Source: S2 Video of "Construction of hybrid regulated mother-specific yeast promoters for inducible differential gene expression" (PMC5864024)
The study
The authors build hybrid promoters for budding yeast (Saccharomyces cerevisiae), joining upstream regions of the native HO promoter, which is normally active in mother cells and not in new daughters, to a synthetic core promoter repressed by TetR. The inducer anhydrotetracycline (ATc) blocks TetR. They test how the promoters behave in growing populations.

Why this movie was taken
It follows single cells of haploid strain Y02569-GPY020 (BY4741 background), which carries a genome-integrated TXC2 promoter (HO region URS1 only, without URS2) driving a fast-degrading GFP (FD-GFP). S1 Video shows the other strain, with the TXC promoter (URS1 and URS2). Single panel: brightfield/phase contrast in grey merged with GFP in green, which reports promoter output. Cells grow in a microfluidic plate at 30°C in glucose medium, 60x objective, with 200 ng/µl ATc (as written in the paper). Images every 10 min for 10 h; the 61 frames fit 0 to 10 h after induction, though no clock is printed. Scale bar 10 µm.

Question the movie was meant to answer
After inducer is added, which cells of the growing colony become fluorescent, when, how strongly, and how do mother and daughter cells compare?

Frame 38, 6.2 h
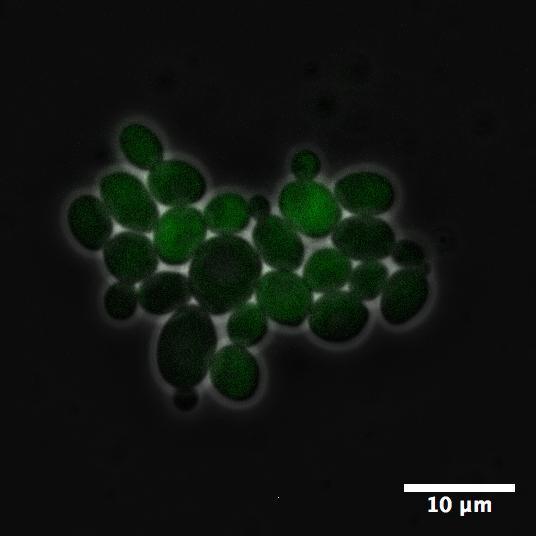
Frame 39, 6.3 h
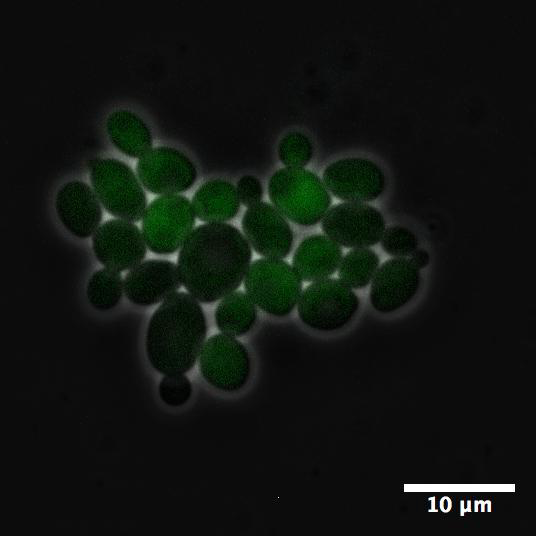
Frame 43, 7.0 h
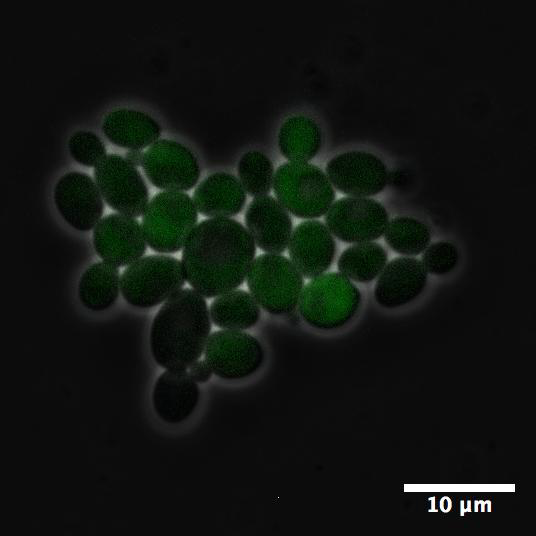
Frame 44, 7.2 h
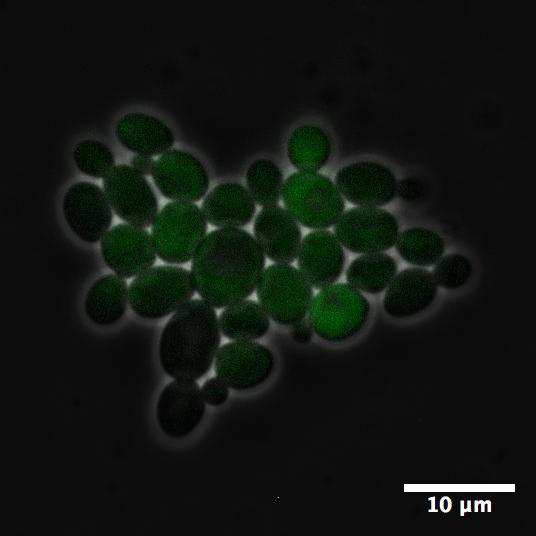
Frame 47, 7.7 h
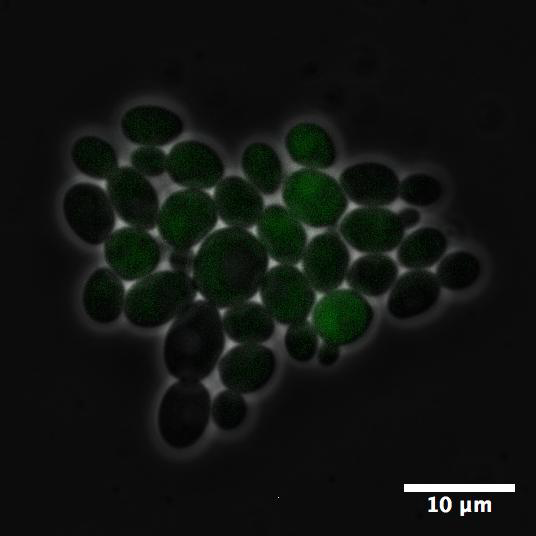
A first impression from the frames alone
One large-celled branch keeps dividing but never fires TXC2 and looks darker than ordinary off cells. Seen: the first daughter, that cell's daughter and their buds bud repeatedly (about 6.0, 8.7 and 8.8 h) yet stay the darkest cells to 10.0 h. The founder gives one weak rise at 6.8-7.2 h and is almost black from about 9.0 h. A dark cell enlarging above her from about 8.5 h may be hers. These cells are unusually large, and in widefield imaging thick cells should give more light per pixel, so they may lack even the basal signal. Known: diploids are larger, and a1-alpha2 represses native HO through its upstream region in a/alpha cells. Inference: one change of ploidy or mating type could link large size with low URS1 output. A damaged reporter or epigenetic silencing fits equally well. Against a complete block, the founder's second daughter brightens weakly at 9.2-9.5 h.

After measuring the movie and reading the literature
Oversized yeast branch: one mother misses a flash
A group of unusually large yeast cells stays dark, but the branch as a whole does fire, most of its dark cells are still young daughters, and only one large mother was seen to miss one flash that all five comparable mothers gave, for a reason this movie cannot show.

The first reader saw a branch of large yeast cells that keeps budding but never lights up. The cells are real, large and dark; they are not one silent branch. What caused the darkness cannot be tested here, because ploidy, mating type, reporter integrity and raw images are unavailable.

The founder, about 40 um2 in profile, buds a first daughter (D1) at frame 14 and a second (D2) at about 31. D1 buds a daughter (G1) at 37 and again at 53; G1 buds at 54. D1 and G1 reach about 34 um2, against 17-25 for most tracked cells; D2 is ordinary. D1 and G1 stay near the bottom of the brightness range from frame 46.

However, the founder brightens at frames 42-45, before her bud at 51, and D2 brightens at 55-59. Two of the four branch cells measured therefore fire, so the founder passed on no complete block, and mating-type repression is effectively excluded.

The firm core is one event. I checked budding for cells born in the movie that made a second bud. Five of six brightened in the preceding cycle; D1 did not. G1 and the buds had not yet had a mother cycle. Five of seven first-cycle cells without bright carry-over showed no clear pulse, so their darkness is common.

Results against this reading: cell 6, and briefly D2, rose before a first bud, and the authors say mother specificity is lost in this strain, so daughter silence is not guaranteed. The five comparison mothers all fired, so D1's miss is unusual. The founder is dark at frame 60 despite her central position.

"Darker than ordinary off cells" does not hold firmly. Background is clipped to zero, cells track the light around them (r = 0.60-0.78), and an ordinary-size daughter is nearly as dark. Size and signal are weakly positively correlated colony-wide, against a general size effect.

The paper reports the same kind of event in its TXC strain: one of 15 mothers, cell 13, never fluoresces, perhaps by mutation, and S1 Video shows that region dark. The TXC2 branch is visible in S3 Fig but not mentioned in the passages I read. What is new is only the pairing with large size, seen once.

I favour young-daughter silence plus one missed pulse (about 50%), over reporter damage (22%) or poor output from oversized cells (20%). Oversized yeast can induce genes poorly, but at far greater sizes. The closest HO study, on stochastic firing and memory, could not be opened. Recovering D1 for ploidy and reporter sequencing, with unclipped images, would decide it.

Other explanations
1. Reporter lost, mutated or silenced in D1 and passed to G1 (about 22%). For: no D1 pulse, darkness in D1, G1 and their buds, and the paper's mutation guess for TXC cell 13. Against: one informative mother cycle only; does not explain the large size or F's weak pulses. Untested.
2. Large size or raised ploidy lowers output without mating-type change (about 20%). For: F, D1, G1 are the largest cells and are weak or silent while normal-sized D2 fires; PMC6386581 reports impaired induction in oversized yeast. Against: its cells are far larger (about 600 fL) and CLN2pr-GFP, though slow, reached similar amplitude; across all cells size correlates weakly positively with signal (r = 0.10-0.38); autodiploidy would duplicate the reporter. Untested.
3. MATa/alpha repression (about 1%). F and D2 fire; strain is MATa; BY4741 lacks functional HO and an autodiploid would be a/a (established knowledge).
4. Edge, vacuole or clipping artefact alone (about 7%). Removes the below-basal claim but not D1's missing pulse; masking the vacuole changes D1 by 1.2 units or less.

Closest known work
Nearest opened: PMC5864024 (source). Same: one dividing mother that never fires in the sister TXC strain. Left as new: the TXC2 case, in which the silent mother and her daughter are oversized and come from an oversized, weakly firing founder.
PMC7806131 (opened, passages): single-cell native HO-GFP as percent of mothers and daughters on; wild-type daughters 2% on. Native promoter with URS2, no large-cell branch.
PMC6386581 (opened, passages): oversized yeast show impaired gene induction. Differs: much larger arrested cells, other promoters.
PMC8496219 (opened, passages): BY strains often autodiploidize in long evolution experiments. No HO-promoter silencing in the passages read.
PMC3752279 (Zhang 2013, stochastic expression and epigenetic memory at HO) and PMC5003236 (promoter memory): tried, not openable. By title they may already cover missed pulses; not read.

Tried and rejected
Below-basal signal as a separate phenotype: not provable (clipped background; ordinary-size cell 8 equally dark at 1-2 units).
Whole-branch block: rejected, F and D2 fire.
Size alone predicts darkness colony-wide: rejected, weak positive correlation.
Vacuole explains D1: rejected.
Daughters are always off in TXC2: rejected on rechecking, cell 6 and briefly D2 rise before their first bud, which weakens my own reading.
Method limits: segmentation split large cells, so discs and marker watershed were used; tracks of 9, 13, 14, 15 drifted, and F, 13, D1, D2 were re-measured by hand. Frame-wide brightness steps (f33 to f34, f60 to f61) handled by frame-median ratio. F's earlier rise at f25-27 coincides with one in D1, so it is not counted as a pulse.

